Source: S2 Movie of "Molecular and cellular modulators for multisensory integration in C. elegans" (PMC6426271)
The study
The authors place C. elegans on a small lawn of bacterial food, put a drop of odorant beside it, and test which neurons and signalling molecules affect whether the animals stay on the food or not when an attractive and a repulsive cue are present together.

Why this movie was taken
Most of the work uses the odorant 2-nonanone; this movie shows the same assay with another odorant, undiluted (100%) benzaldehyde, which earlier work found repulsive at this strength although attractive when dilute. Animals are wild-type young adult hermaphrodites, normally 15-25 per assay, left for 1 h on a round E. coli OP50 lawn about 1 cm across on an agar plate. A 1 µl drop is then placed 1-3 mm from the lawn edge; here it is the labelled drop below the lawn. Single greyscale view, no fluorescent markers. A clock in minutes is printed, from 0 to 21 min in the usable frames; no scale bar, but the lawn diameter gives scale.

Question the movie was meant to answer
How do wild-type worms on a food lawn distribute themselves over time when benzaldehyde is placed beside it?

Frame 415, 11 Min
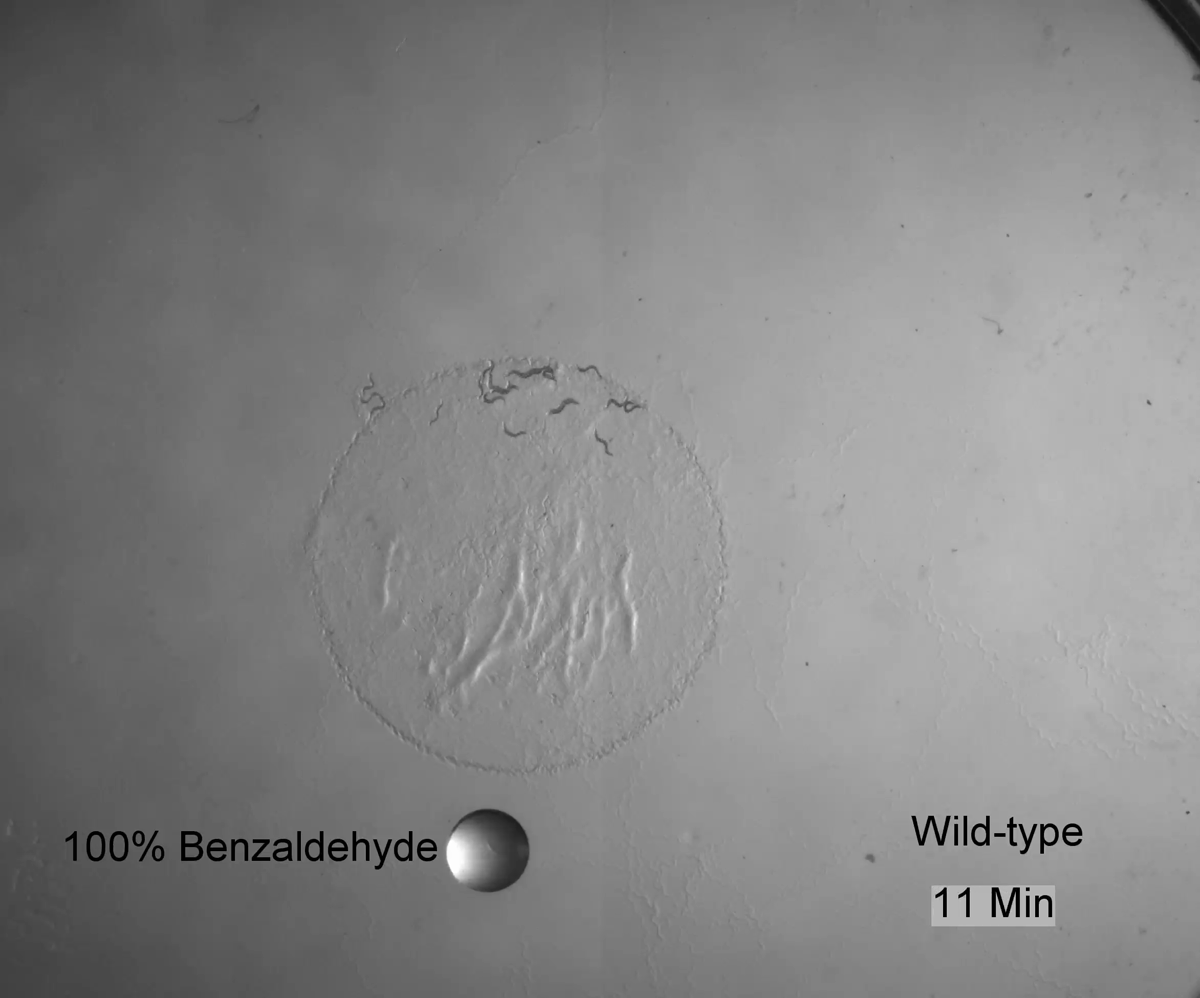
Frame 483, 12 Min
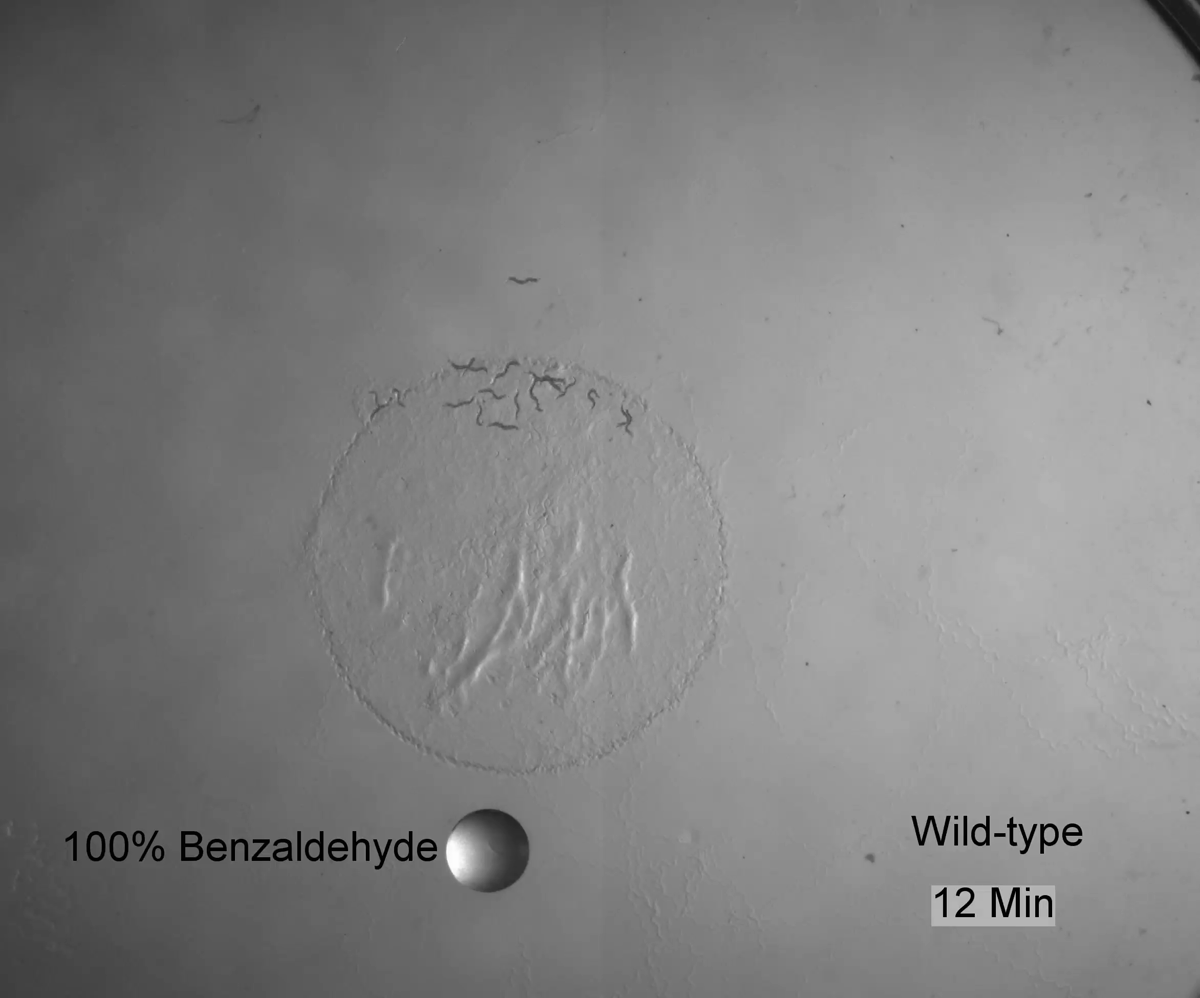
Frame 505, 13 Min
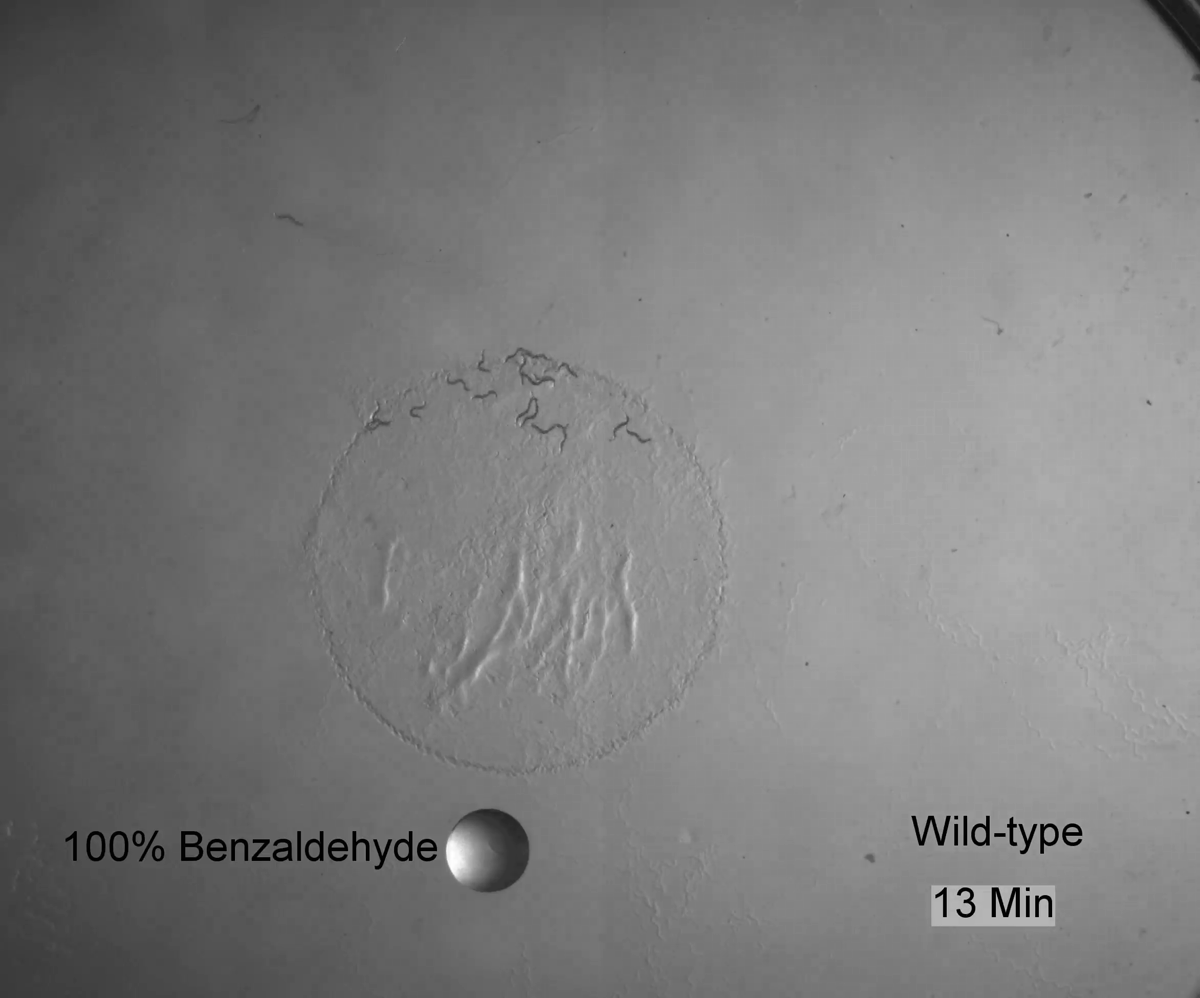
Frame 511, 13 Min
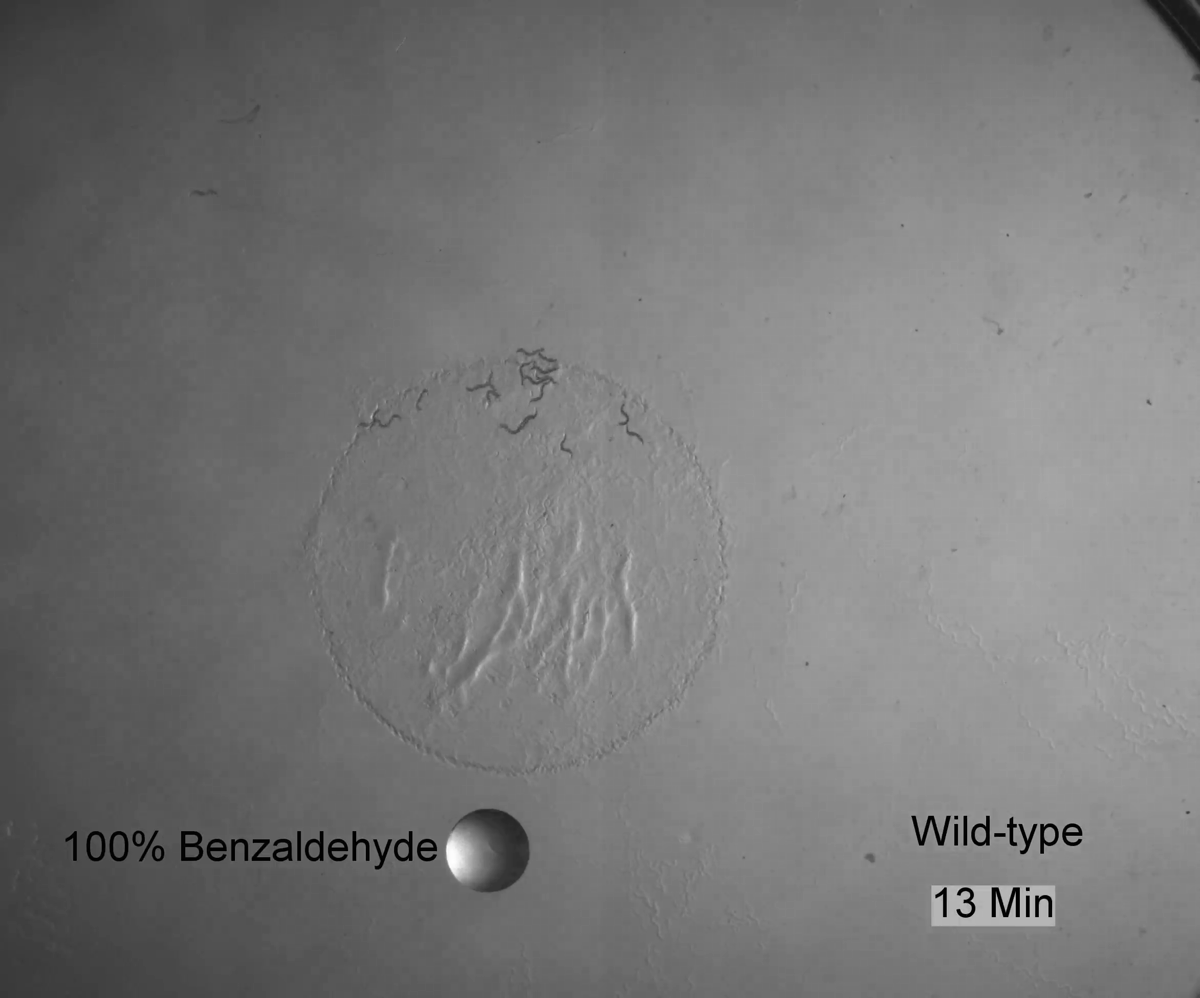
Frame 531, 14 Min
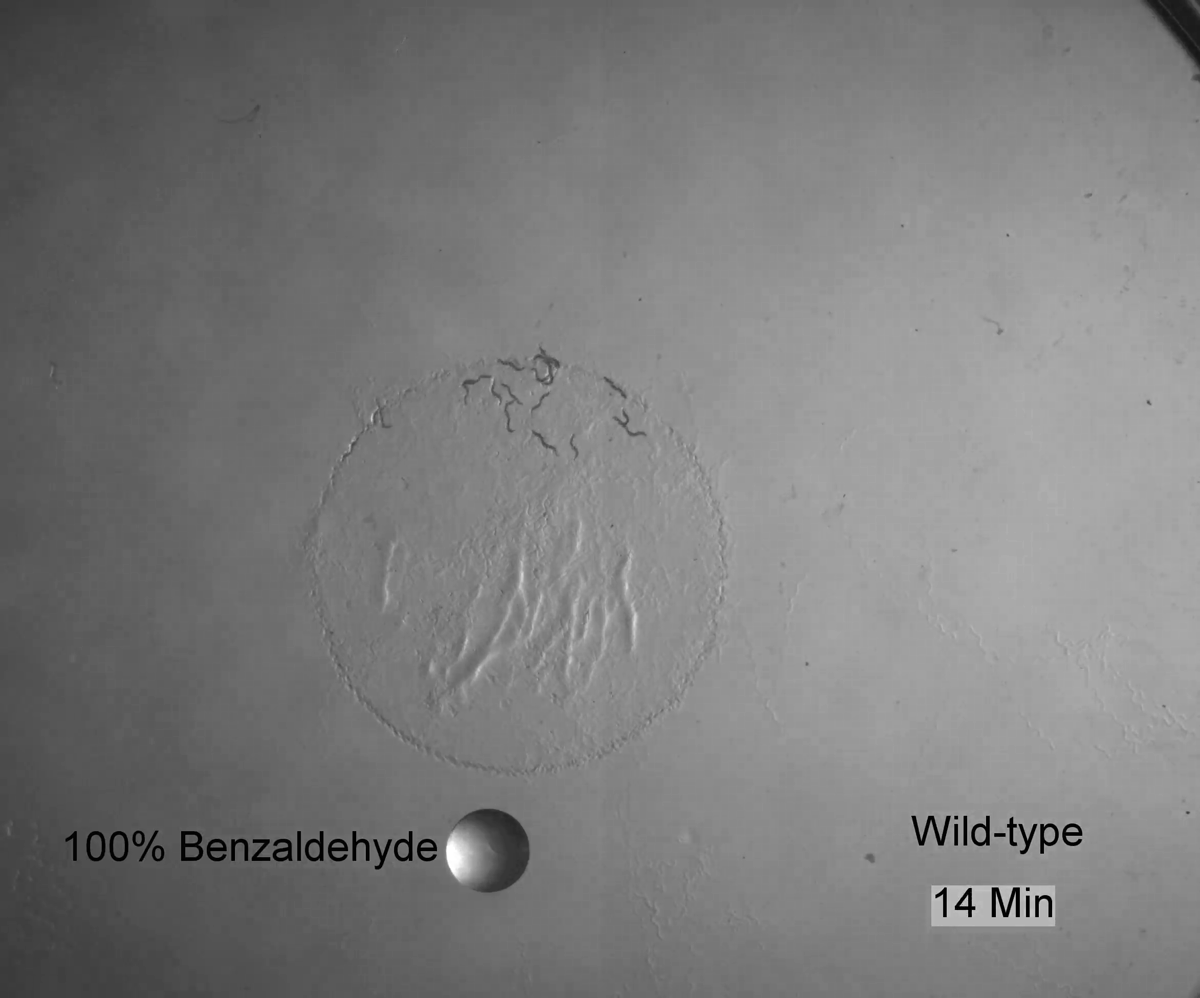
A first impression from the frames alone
Departures rise while the inner limit of the tolerated zone does not move outward. Seen: from about 11 to 21 min the deepest worms stay roughly 1-2 mm inside the far rim, with no steady outward shift, yet sustained exits become much more frequent from about 16 min. Around 19-20 min some animals lie as deep as, or deeper than, before. Inference: if rising vapour alone drove the exits, the inner limit should press outward at the same time. The decoupling favours a change in the decision at the outer border, such as fading food retention, sensitisation or heightened arousal, over stronger local odour. The note explanations leave this open, and this comparison may discriminate between them.

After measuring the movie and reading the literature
Worms quit food without being pushed further outward
Beside a drop of undiluted benzaldehyde, worms crowd at the far edge of their food and from about 16 minutes walk off it several times more often (9 of 11 departures), although those still on the food are not pressed any closer to the far edge than before.

The deciding tests, vapour at the far rim, drop removal and replicate plates, cannot be run on these movies, so the cause stays open. What can be seen is this.

Wild-type worms on food beside a benzaldehyde drop first retreat to the far side. The nearest on-lawn worms go from about 5 mm from the drop at minute 2 to 10.4 mm at minute 11. There the retreat stops: from 11-16 to 16-21 min the limit changes by -0.15 mm (CI -0.32 to +0.02), so it does not move outward. Yet 9 of 11 departures fall after 16 min, 9 in 56 worm-minutes against 2 in 155 before (scan-corrected p 0.0005). The reader's observation is real on this plate. Its inner tail is, however, only one or two animals, and by rim depth the number of worms more than 1 mm inside fell from 2.8 to 1.6, about in step with the total.

The 2-nonanone movie (1 of 1) also shows leaving without outward pressure: 17 exits, 4 returns, and an inner limit that moves 1.5 mm back toward the drop. The timing differs: its exit rate rises at about 5 min and not again after 10 min (ratio 1.6, p 0.25), so the inward drift does not accompany a further rise.

The reader's inference is weaker than the observation. A stationary limit could reflect adaptation or a flattening gradient while dose at the rim rises. Sorting of tolerant animals may contribute, though some moved inward in both movies. Arousal has partial support: isolated benzaldehyde worms speed up from 54 to 71 um/s, but 2-nonanone worms slow from 109 to 84 um/s while leaving goes on. Lighting in the benzaldehyde movie also changes at 12.7 min, without image shift; the paper's own curve rises at a similar time (Fig 6A), so this is unlikely to be the cause.

The paper already states the two steps, to the edge and then off after 10-15 min, plots the leaving, and separates edge-reaching from leaving by dose and genotype. Without repellent, 0-9% of wild types are outside. Later notes make the same separation by species and sex, and PMC7874617 reports time-dependent avoidance of food with undiluted benzaldehyde. What is left is the time course of worm position against exit rate, on two single plates: a modest extension of a known dissociation. The next test is tracked individuals on replicate plates with vapour measured at the far rim.

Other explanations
1. Rising vapour or dose at the rim drives exits while adaptation or a flattening gradient holds the limit (about 25% as sole cause). For: vapour not measured; cannot be excluded. Against: needs a compensating process; S1's inward return is hard on simple rising repulsion.
2. Sorting of tolerant stayers from leavers (about 10% as sole cause). For: S2 worms deeper than 1 mm fall with the total (2.8 to 1.6). Against: in S2 the number within 10 mm of the drop rises 0.12 to 0.53, and in S1 the number within 9.5 mm rises 0.28 to 1.46, so some animals moved inward. Identities were not tracked.
3. Heightened arousal, as a contributor (overlaps the others). For: S2 speed 54 to 71 um/s; leaving arises from roaming. Against: S1 speed FALLS 109 to 84 um/s while leaving goes on; S2 minute-by-minute correlation with leaving rho 0.46, p 0.06; S1 rho -0.03.
4. Disturbance by the lighting change at 12.7 min (about 7%). For: precedes the rise. Against: no image shift after it, 3 min lag, and Fig 6A rises between 10 and 20 min in n = 2 assays.
5. Measurement artefact (about 3%): the outward move at 2-11 min is detected, and exits are visible by eye.

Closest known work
Nearest: PMC6426271 (source, opened in passages): same assay; delayed leaving plotted, and edge-reaching separated from leaving by dose and genotype. Left as new: the time course of the inner limit against exit rate within one wild-type population.
PMC7874617 (opened in passages): undiluted benzaldehyde causes time-dependent food leaving, hypothesised to be independent of habituation; higher doses raise motility; worms start returning after 2 h. Drop in mid-lawn; in those passages, no position time course.
PMC7704264 (opened): C. portoensis reaches the far edge normally but stays there longer; separation between species.
PMC9375158 (opened in passages): males reach the edge normally but leave late; separation between sexes.
PMC10752585 (opened in passages): leaving arises probabilistically from roaming; no repellent.

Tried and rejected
A first circle fit used wrong coordinates and was discarded; a check replaces it. Pixel-turnover motility suggested a doubling of arousal in S2, but clustering and the image change at 12.7 min affect it; centroid speed of isolated worms rises less. Arousal as common cause rejected: S1 speed falls. A continuing exit rise during S1's inward drift rejected: ratio 1.6 after 10 min, p 0.25. An inward shift in S2 is not claimed: both CIs include zero. Drop shrinkage not shown (4824 to 4481 thresholded px, constant height, changed background). A check failed on a syntax error.

